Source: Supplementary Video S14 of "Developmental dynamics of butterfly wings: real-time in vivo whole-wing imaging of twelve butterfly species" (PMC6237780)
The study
The authors record whole wings of living butterfly pupae by time-lapse photography, in nymphalid, lycaenid and pierid species, to follow changes in wing tissue and colour during pupal development. In many species the forewing is surgically lifted to expose the wing surfaces; where the pupal cuticle is clear enough, the wing is filmed through it.

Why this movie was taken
It is the unoperated recording of a lycaenid, Zizeeria maha okinawana (from Okinawa). Two intact pupae lie one above the other, and the dorsal forewing is viewed through the semi-transparent cuticle. There is no genetic manipulation, stain or fluorescent marker; colours are those seen by an ordinary camera (Canon EOS Kiss X7 with a reversed lens). Stills were taken every 1 min, starting within 1 h after pupation and continuing for several days, then compiled at 29.97 fps. The real time between distinct movie frames is not certain. No clock or scale bar is visible in the frames supplied.

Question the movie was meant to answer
How do the outline and colouring of the dorsal forewing change over pupal development without surgery, and where and when does any colour appear?

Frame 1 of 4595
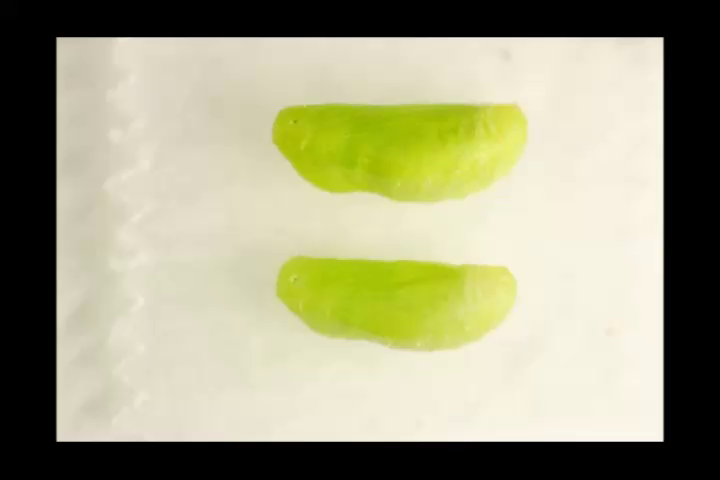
Each pupa is rebuilding a caterpillar's body into a butterfly, and the forewing lies just under the cuticle along its flank. The wing is a flattened sac of two epithelial sheets, with haemolymph, tracheae and future veins between them; its dorsal sheet faces the camera. In other butterflies, this epithelium separates from the pupal cuticle, trims its margin by cell death, and sets aside scale precursors that grow scales. Scale pigment and reflective nanostructure come late, so colour reports scale maturation rather than when the pattern was specified. Leaving the animals intact tests whether outline and colour can be followed without surgical disturbance.

Both animals are at the start, within an hour of pupation according to the recording details. The shallow waist between thorax and abdomen suggests that the back is the curved edge and the head the end bearing a small dark point, probably near the developing eye. The smooth, more saturated area behind the head, against the paler abdomen, probably includes the wing case, but the wing border is indistinct. No adult colour is visible: the body tint probably comes from bile pigment and carotenoids in haemolymph, cuticle and underlying tissue, seen through cuticle that is still fresh.

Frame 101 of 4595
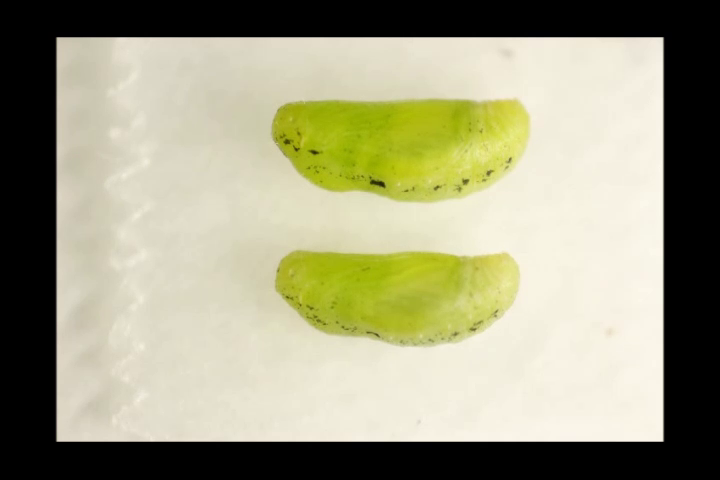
The pupae are hardening and tanning their new cuticle, and melanin is filling in its markings. In newly moulted insects, epidermal cells supply dopa and dopamine, which laccase and related oxidases in the cuticle convert to quinones and melanin. Here spots emerge faintly after about frame 33 and darken steadily while keeping their size and place, and they are still darkening when the interval ends. That fits local oxidation in a pattern already laid down by the epidermis, rather than moving cells or a spreading wound response. They lie along the back and flanks, repeat on the abdominal segments, and occur in both animals; the upper pupa darkens earlier and has larger blotches, including one near the waist.

This is pupal colour, not scale colour: the wing case stays almost unmarked. Its rear border against the abdomen and fine lengthwise streaks become clearer, probably as the wing settles against the firming cuticle; the streaks may be tracheae or vein channels.

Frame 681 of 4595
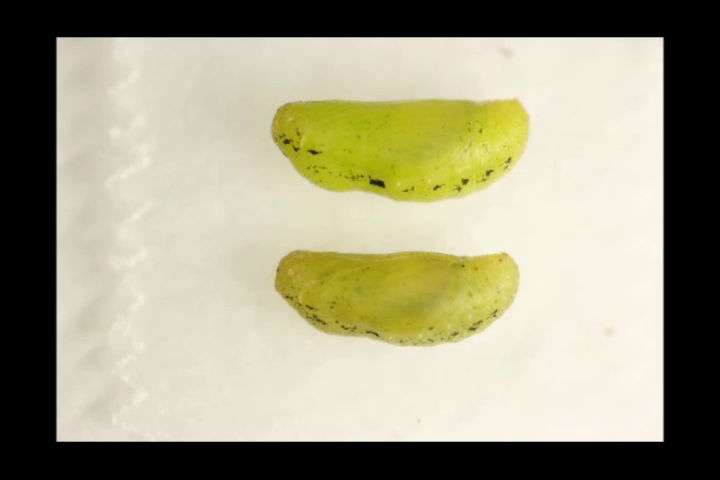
The pupae are finishing their cuticle rather than colouring their wings. Melanin keeps building in the same blotches early in the interval, levelling off by about frame 200 in the upper animal and 300 in the lower, without any change of outline. A few small marks darken later, including one at the rear of the lower animal's wing case, so local oxidation continues after the main pattern has stabilised.

General body colour changes separately: both animals lose green over the first few hundred frames, but the lower pupa also turns clearly duller and tanner before slowing, while the upper one shifts less. Because they share the same steady light, this difference is biological. Diffuse sclerotization, with catechol-derived quinones cross-linking and tinting cuticle proteins, probably contributes; changing haemolymph bile pigment or carotenoids could too.

The darker streaks near the wing base fade in both animals, leaving a more even wing case. Haemolymph may be redistributing, or the wing epithelium may be separating from the cuticle (apolysis), but surface views cannot distinguish these. The wing case outline holds and no scale colour appears, so any cell division or scale-precursor specification remains hidden.

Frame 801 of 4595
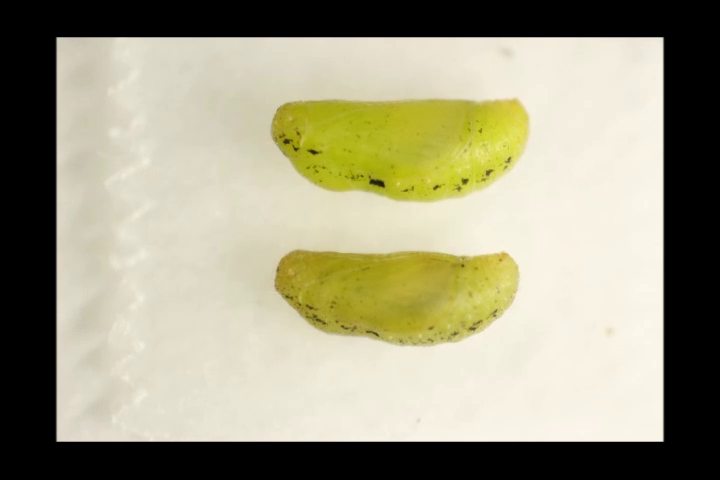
The pupae have entered a quiet stretch: most cuticle melanization has stopped, and the wing has not begun to colour. In both animals the blotches along the back and flanks keep their outlines and darkness. The exception is the small mark at the rear ventral corner of the lower animal's wing case, which goes on darkening, so local oxidation has not run its course there. The greener and tanner body tints persist side by side, with at most a slight dulling over the wing cases.

A soft-edged shadow lies beneath the rear of each wing case and shifts only subtly in tone. Its blurred border suggests deeper tissue, perhaps gut, fat body or pooled haemolymph, seen through the wing, rather than scale pigment. The wing case border holds too, but it is a cuticular mould and need not follow the living wing's margin. In other butterflies, scale precursors differentiate while the wing is still colourless, so hidden development is likely but is not shown here.

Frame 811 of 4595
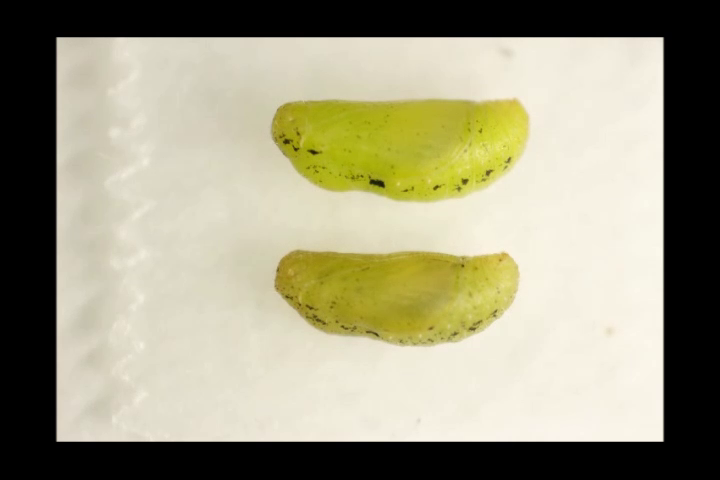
The pupae stay in the quiet phase, with no developmental step visible over this short interval. The melanin blotches and small spots keep their shape and place in both animals, and no scale colour appears on the wing cases.

The soft shadow beneath the rear of the wing cases also holds. The slight tonal difference across the interval affects the wing cases of both animals and the lower head equally and arrives in a single step, so it belongs to the recording rather than to tissue. It gives no evidence of haemolymph shifting or of gut and fat body moving beneath the wing. Pupal wings of this species are known to contract slowly from about 14 to 71 hours after pupation (PMC8320941), and pupae pump haemolymph, but neither is resolved here. The shadow's blurred border still makes deeper tissue or fluid its likeliest source.

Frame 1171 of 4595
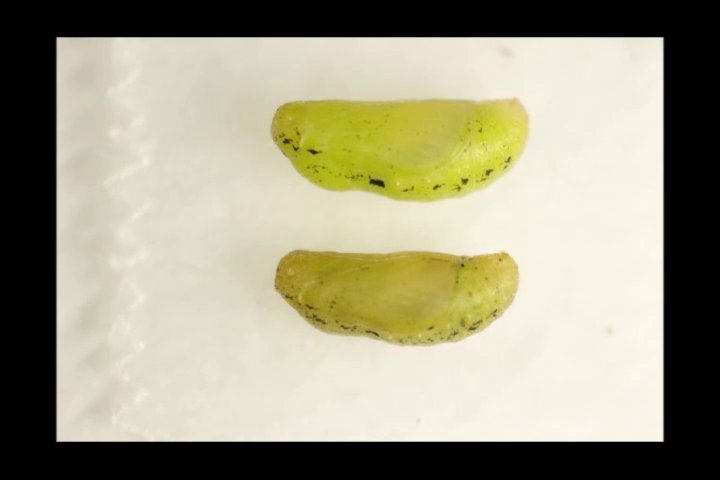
The wing region is slowly becoming less transparent while most of the finished cuticle stays as it was. In both pupae the rear of the wing case turns more even and slightly milky, the soft shadow in the lower animal loses about a third of its contrast, and the curved border against the abdomen stands out more. The upper animal's abdomen stays bright while its wing region dulls, so general tanning is an unlikely cause. In the lower animal, the head and thorax also look slightly tanner, so its body tint may contribute.

The lower pupa keeps tanning locally: from about frame 900 a row of brown marks appears along the rear border of its wing case, beside the darkening corner spot. The upper animal has no match, so this may be a repair or stress response, or individual variation.

A thickening wing epithelium, perhaps with early scale outgrowth, could scatter more light and veil the tissue beneath. Haemolymph leaving the wing, or a gap opening at apolysis, could look similar. Pale lines following the rear border are clearer in the upper pupa, but margin retreat cannot be resolved. No scale pigment is visible.

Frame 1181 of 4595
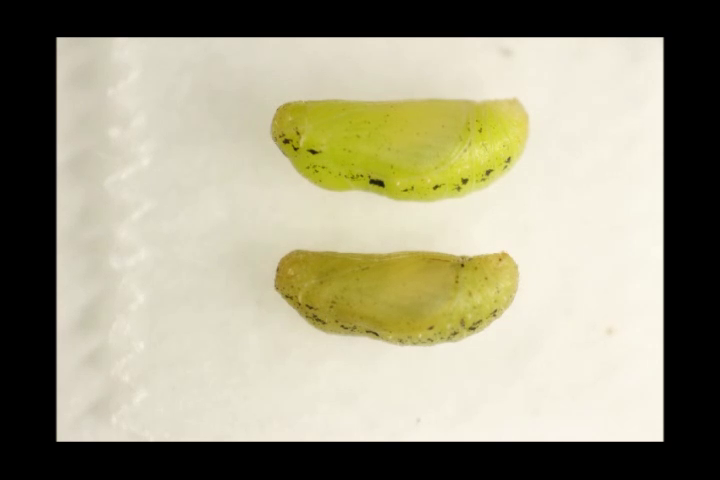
The pupae make no visible developmental step here: the melanin blotches, the wing case borders and the brown marks along the lower animal's rear wing border all hold, and no scale pigment appears.

A faint difference in shading within the lower animal's wing case cannot be read as moving tissue. It arrives in one step, together with a slight dimming of the head, abdomen and both wing cases, so it is a recording effect. It therefore says nothing about haemolymph or deeper organs shifting beneath the wing, and it leaves the slow clouding of the wing region as the better-supported trend. The pale lines along the upper wing's rear border do not clearly move, so this interval adds no evidence of margin retreat.

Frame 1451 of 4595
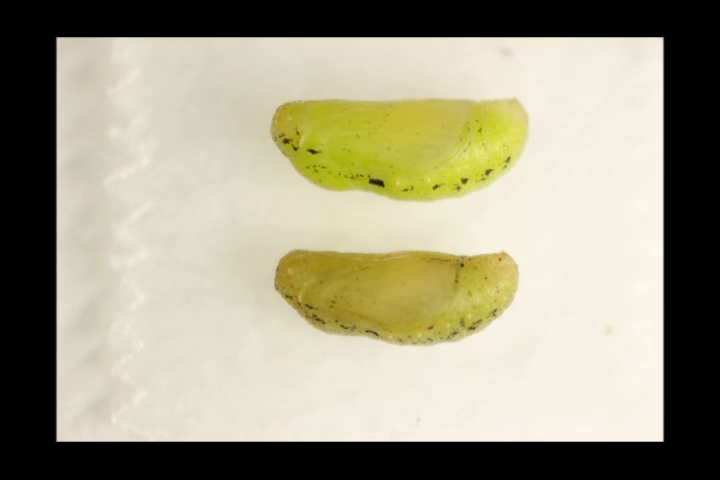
The forewings keep losing transparency, and the slow course suggests that tissue in or just beneath the wing is changing. In both pupae the shadow under the rear of the wing case fades further, and the wing region becomes more even and slightly paler. In the upper animal this dull cast contrasts with the still-bright abdomen, while the cuticular blotches hold, so new cuticle pigment is an unlikely cause. In the last 50 frames or so the upper wing's outer part stops paling and begins to turn yellower, which the wing base and abdomen do not do; the lower wing shows no such turn.

Persistence of the clouding in both animals makes a passing fluid shift unlikely. A thickening epithelium, perhaps with unpigmented scale cells beginning to grow out, would scatter light this way; in this species scale buds are already growing by 45 hours after pupation (PMC8320941). Rearranging fat body or slow haemolymph withdrawal could still contribute.

The pale lines along the upper wing's rear border stay in place, giving no evidence of margin retreat, and neither wing shows scale pigment.

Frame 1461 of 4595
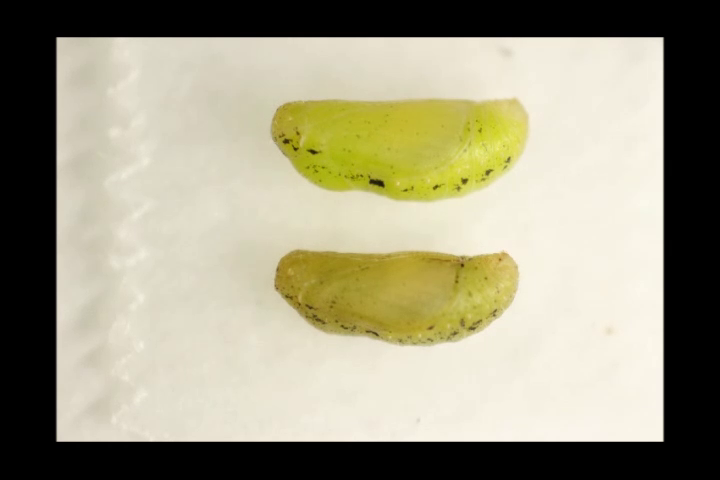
The pupae show no clear developmental step over this short interval. The melanin blotches, wing case borders and pale lines along the upper wing's rear edge all stay in place, and neither forewing shows scale pigment. The lower animal's wing looks marginally duller and its faint internal shading slightly rearranged, but this is no larger than the flicker between neighbouring frames, so it cannot be assigned to haemolymph, deeper organs or the wing itself.

The stillness is compatible with the earlier reading that the wing loses transparency slowly, over hundreds of frames rather than ten. It does not help separate a thickening epithelium or early unpigmented scales from rearranging fat body or withdrawing haemolymph. Scale cells may well be growing beneath the cuticle, as in other butterflies before pigment appears, but nothing here shows it.

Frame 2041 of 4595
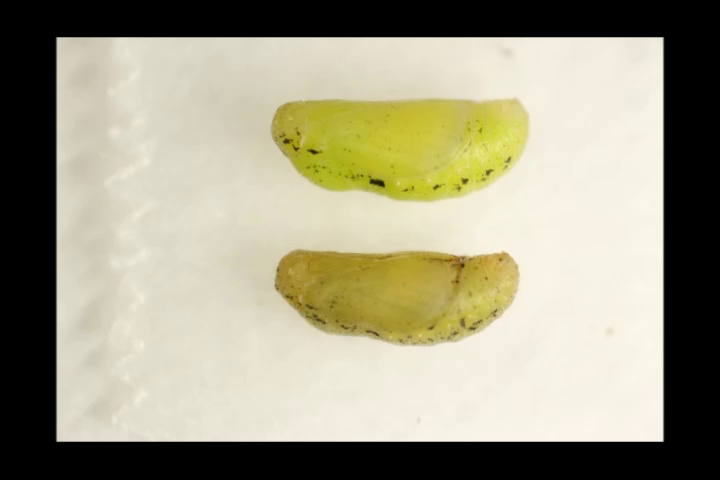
The outer forewing is changing tone in a distinct step rather than simply clouding further. In the upper pupa the milky outer wing turns clearer yellow mainly between about frames 1400 and 1600, then holds; in the lower one the pale tan patch at the rear of the wing makes a smaller, similar turn only after about frame 1950. The upper wing base and abdomen do not follow, and the melanin blotches hold, so the change belongs to the wing or the tissue pressed against it. The same step some 500 frames apart is the first sign that the lower animal runs behind.

The yellow tissue now stops short of the wing case's rear border, leaving a duller, paler rim, clearest in the upper animal. In this species the two wing epithelia shrink and re-expand before coalescing with a whitish edge, and the dorsal sheet probably shrinks after detaching from the cuticle rather than degenerating extensively (PMC8320941). The rim could mark such an edge, but the retreat itself is not resolved here, and deeper tissue could still contribute.

At the lower wing's rear ventral corner, brown marks become more continuous, so slight local tanning or melanization persists. Neither wing shows scale pigment.

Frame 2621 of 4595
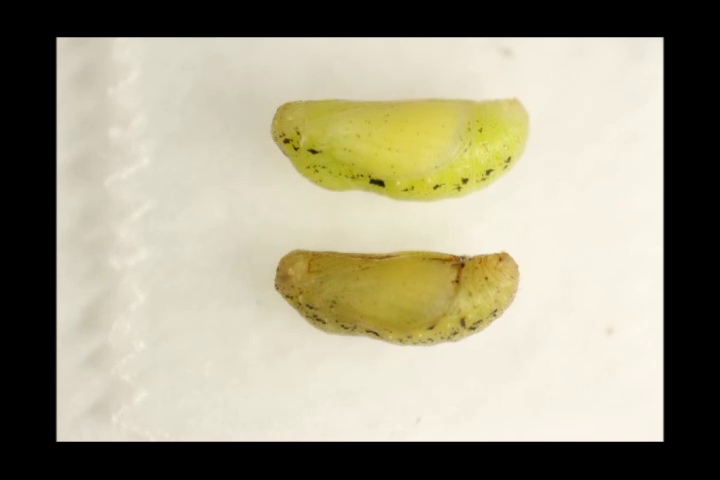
The forewings are becoming a distinct opaque yellow layer. In the upper pupa the rear of the wing case turns from translucent yellow-green to creamy yellow, most clearly late in the interval, while the abdomen stays green and the melanin blotches hold. The lower pupa's wing finishes its turn to yellow early and then hardly brightens. This local change argues against general cuticle tanning.

The yellow ends at a smooth curve just inside the rear border of the wing case, leaving the pale rim outside it. That shape makes the living wing the likely seat of the change. In a companion recording of this species, an exposed hindwing itself turns from clear to opaque pale yellow, also with a pale rim outside it, and whitening in this species indicates elongated scales (PMC8320941). Growing, still unpigmented scales probably scatter light and hide the green tissue below; less bile pigment could add to the effect.

In the lower animal, brown lines sharpen near the head and the abdominal folds become tanner, probably through continued local cuticle tanning. Neither wing shows adult colour.

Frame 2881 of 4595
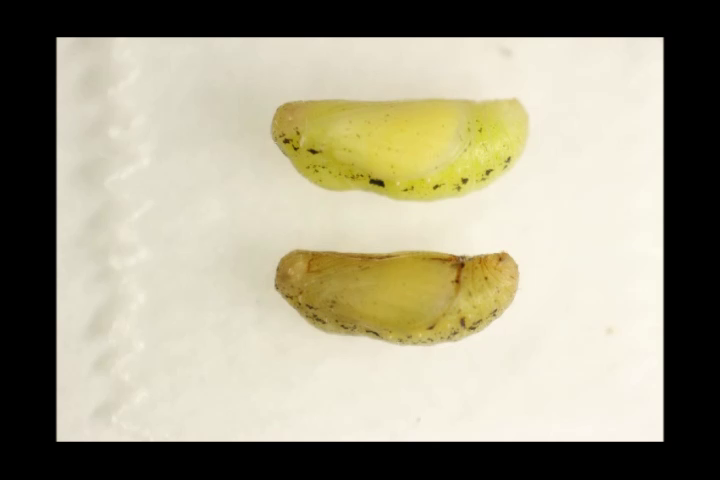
The opaque yellow layer in the forewing is consolidating and spreading slowly, still without adult pigment. In the upper pupa, creamy yellow becomes more even and extends toward the wing base, and its edge against the pale rim inside the rear border grows crisper, while the rim keeps its width. In the lower pupa, the dull patch at the rear of the wing gives way to a more uniform pale yellow. The melanin blotches hold in both, so the change lies beneath the cuticle.

The continued, wing-shaped clouding fits a thickening epithelium with unpigmented scales, which would scatter light and hide deeper tissue. Yet the upper abdomen also becomes slightly paler and less green, so a body-wide change in bile pigment or fat body probably contributes. The persistent rim may be clear tissue beyond the wing's scaled area or the place of future fringe scales.

The upper animal's head turns slightly browner late in the interval, perhaps through cuticle tanning or early eye pigment, which cannot be separated here.

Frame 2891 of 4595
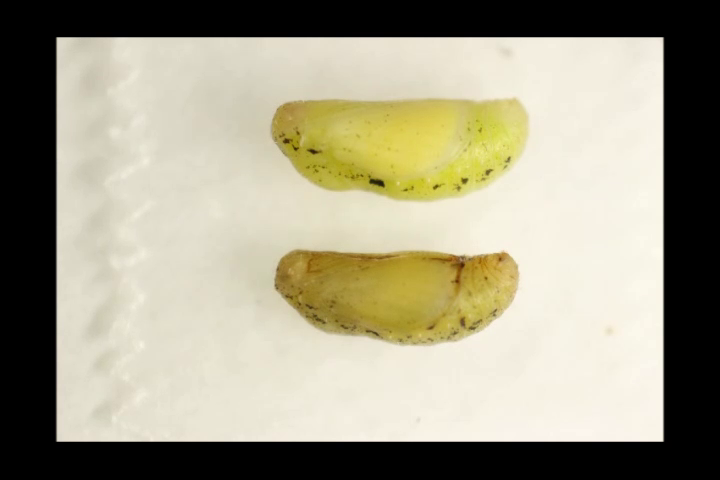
The pupae take no clear developmental step over this short interval. In both animals the opaque yellow layer keeps its extent, the melanin blotches and brown cuticular lines hold, and neither forewing shows scale pigment. The upper wing looks marginally more yellow, and the lower wing's yellow patch stands out a little more from the tanner tissue toward its base, but these differences are about the size of frame-to-frame variation and cannot be read as growth or pigment synthesis.

The pale rim inside the rear border stays visible, most clearly in the upper animal. It may still be tissue outside the future adult margin, the place of future fringe scales, or simply the edge of deeper tissue. The stillness is consistent with slow clouding by unpigmented scales, to which fat body may add.

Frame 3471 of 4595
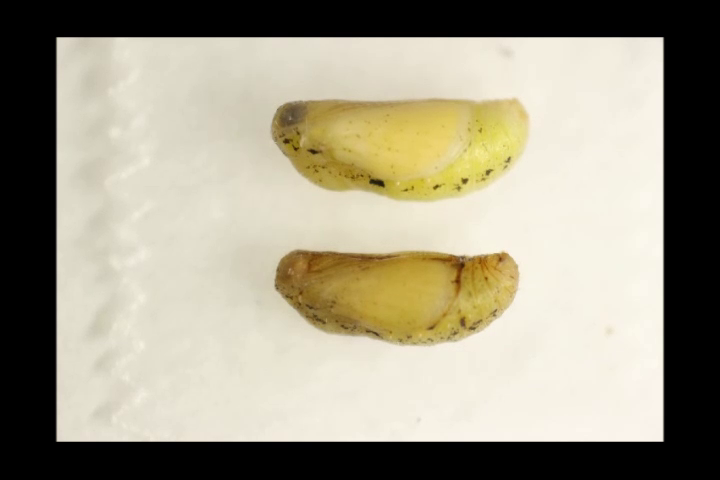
Both pupae are beginning to pigment their compound eyes, the first adult colour in the movie, with the upper one well ahead. In the upper animal a reddish-brown patch beneath the head cuticle deepens steadily, is reddest near frame 3100, then turns slate-dark with a defined edge, while the surrounding melanin blotches hold. This settles the earlier doubt about the browning head in favour of eye pigment. In other butterflies, ommatidial pigment cells accumulate tryptophan-derived ommochromes, which shield each light-sensing unit from stray light. In the lower animal a weaker reddish-brown patch emerges at the same place from about frame 3200 and is still in that early phase at the end, so it is developmentally behind.

Both wings shift from yellow toward a warmer cream, mainly later in the interval, and the upper thorax loses green. Unpigmented scales maturing over the wing could add pale scatter, with falling bile pigment or changing fat body contributing. The upper wing's pale rim stays distinct; whether it is peripheral tissue or fringe scales remains open. Neither forewing shows dark scale pigment, so eye colour precedes wing colour here.

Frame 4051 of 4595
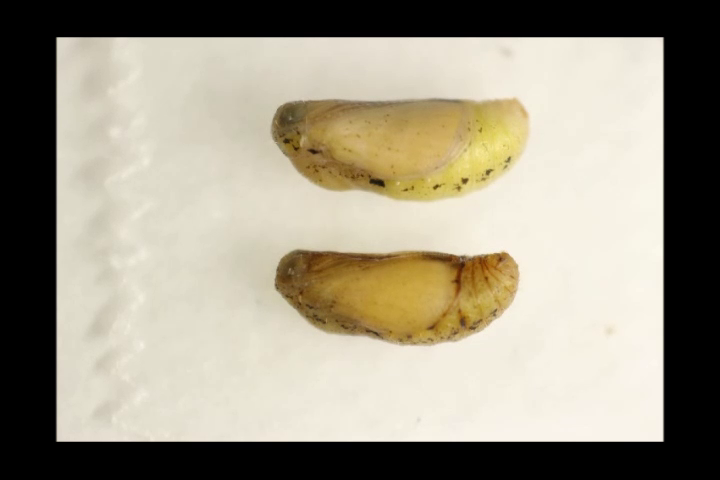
The lower pupa's compound eye now passes from reddish brown to slate-dark, so the two animals follow the same sequence about 500 frames apart, the same lag as in their earlier wing yellowing. The patch deepens through the first part of the interval and levels off by about frame 3900, while the upper eye no longer changes.

The forewings are changing too, and the upper animal's is ahead. It passes from yellow through peach to a dull greyish beige, while the abdomen stays yellow-green and the melanin spots hold, so the change belongs to the wing or tissue just beneath it. Late on, a thin grey line sharpens along the inside of its rear margin, and the ventral edge, where the wing's leading edge and the folded appendages lie, also greys.

Scale cells may be starting to deposit melanin, with marginal or fringe scales early, but thickening scale cuticle or darkening underlying tissue could contribute. The lower wing only warms from greenish yellow to tan-yellow. Neither shows a clear adult pattern.

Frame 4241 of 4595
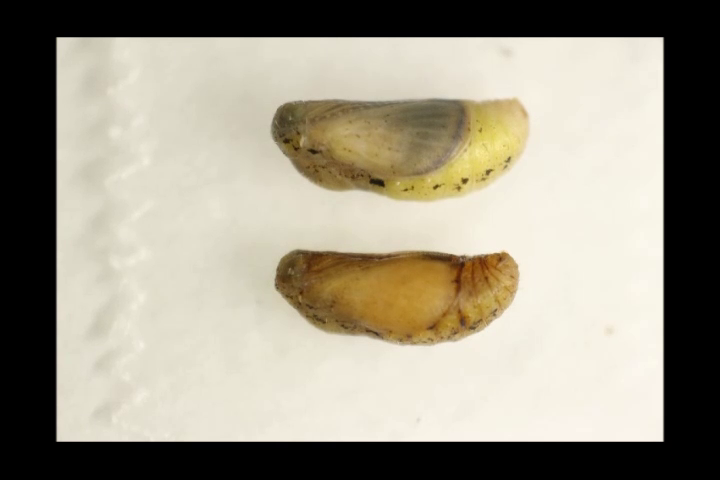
The upper pupa's forewing scales are probably now depositing melanin, giving the first clear adult wing colour. A faint grey cast develops slowly through most of the interval, becomes distinct on the ventral side of the outer wing, then darkens abruptly near the end. It is strongest toward the future wing tip and outer margin, and the base stays cream. Streaks fan toward the margin along the expected course of the veins, while the cuticular spots hold, placing the pigment in the wing rather than in the cuticle or fat body.

In other butterflies, dark scales melanize late, as their enzymes and dopamine-derived precursors become available; a coordinated onset could explain this acceleration. The border rim also darkens, favouring marginal or fringe scales over discarded peripheral tissue. No blue is evident, so structural colour and sex remain unreadable.

The lower wing only warms to orange-tan, resembling the upper wing's earlier peach phase and consistent with its delay.

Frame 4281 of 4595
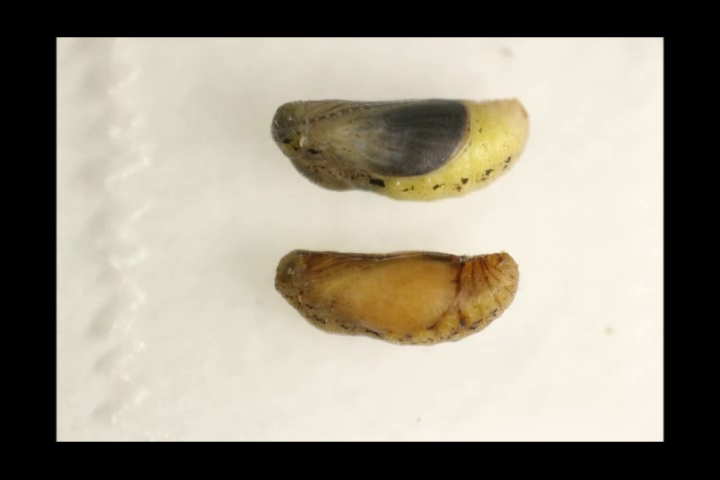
The upper pupa's forewing scales are melanizing in a rapid, coordinated burst, turning the outer wing from grey to nearly black. The darkening intensifies first near the wing tip, then fills the outer margin toward the back and encroaches on the base, which greys but stays paler. The graded inner edge fits scales maturing at staggered times, each probably oxidizing dopa or dopamine into melanin in place, more than pigment spreading between cells. The outline holds, so this is colour, not growth. Pale lines along the probable veins persist but lose contrast as the scales between them darken.

The antenna is probably pigmenting too: a beaded, banded line sharpens along the wing's leading edge. The head and thorax also grey, while the abdomen stays yellow-green. A paler base could become blue in a male, but no blue is evident, so sex remains unreadable.

The lower wing stays orange-tan with no clear dark scales, still lagging or possibly stalled.

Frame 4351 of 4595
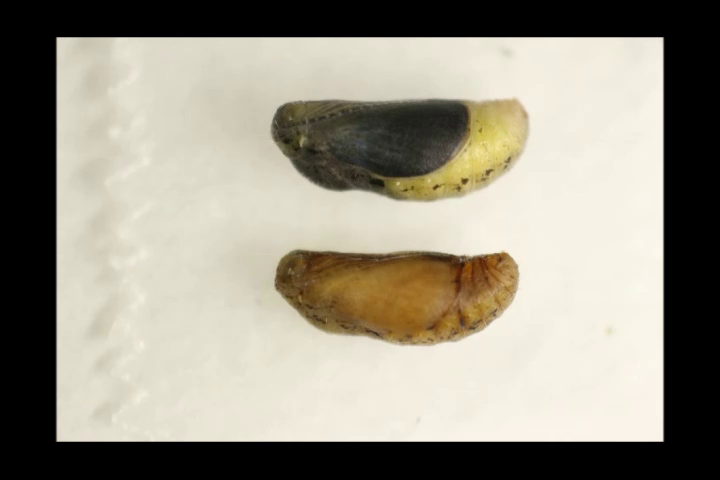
The upper pupa's melanization wave is now reaching the forewing base, so nearly the whole dorsal wing is dark. The outer wing, already near black, deepens only a little, while the base passes from beige-grey to charcoal, reaching half its darkening about 50 frames after the tip and outer margin did. This supports staggered scale maturation, with basal scales following those near the tip and margin. The thorax darkens alongside, probably as its own scales, hairs and adult cuticle pigment. The abdomen's flanks stay yellow, but its back just behind the waist starts to grey, so melanization is spreading region by region.

A faint bluish cast appears over the middle and base of the wing as the background darkens. In this species males have bluish dorsal scales and females black ones (PMC2931505). In lycaenid males, layered scale nanostructures reflect blue and underlying melanin strengthens it by absorbing stray light; weak scatter from cuticle over dark tissue could look similar, so sex remains uncertain.

The lower wing stays tan without dark scales. With a lag of about 500 frames, its scales would not yet be expected to darken, so this alone does not indicate arrest.

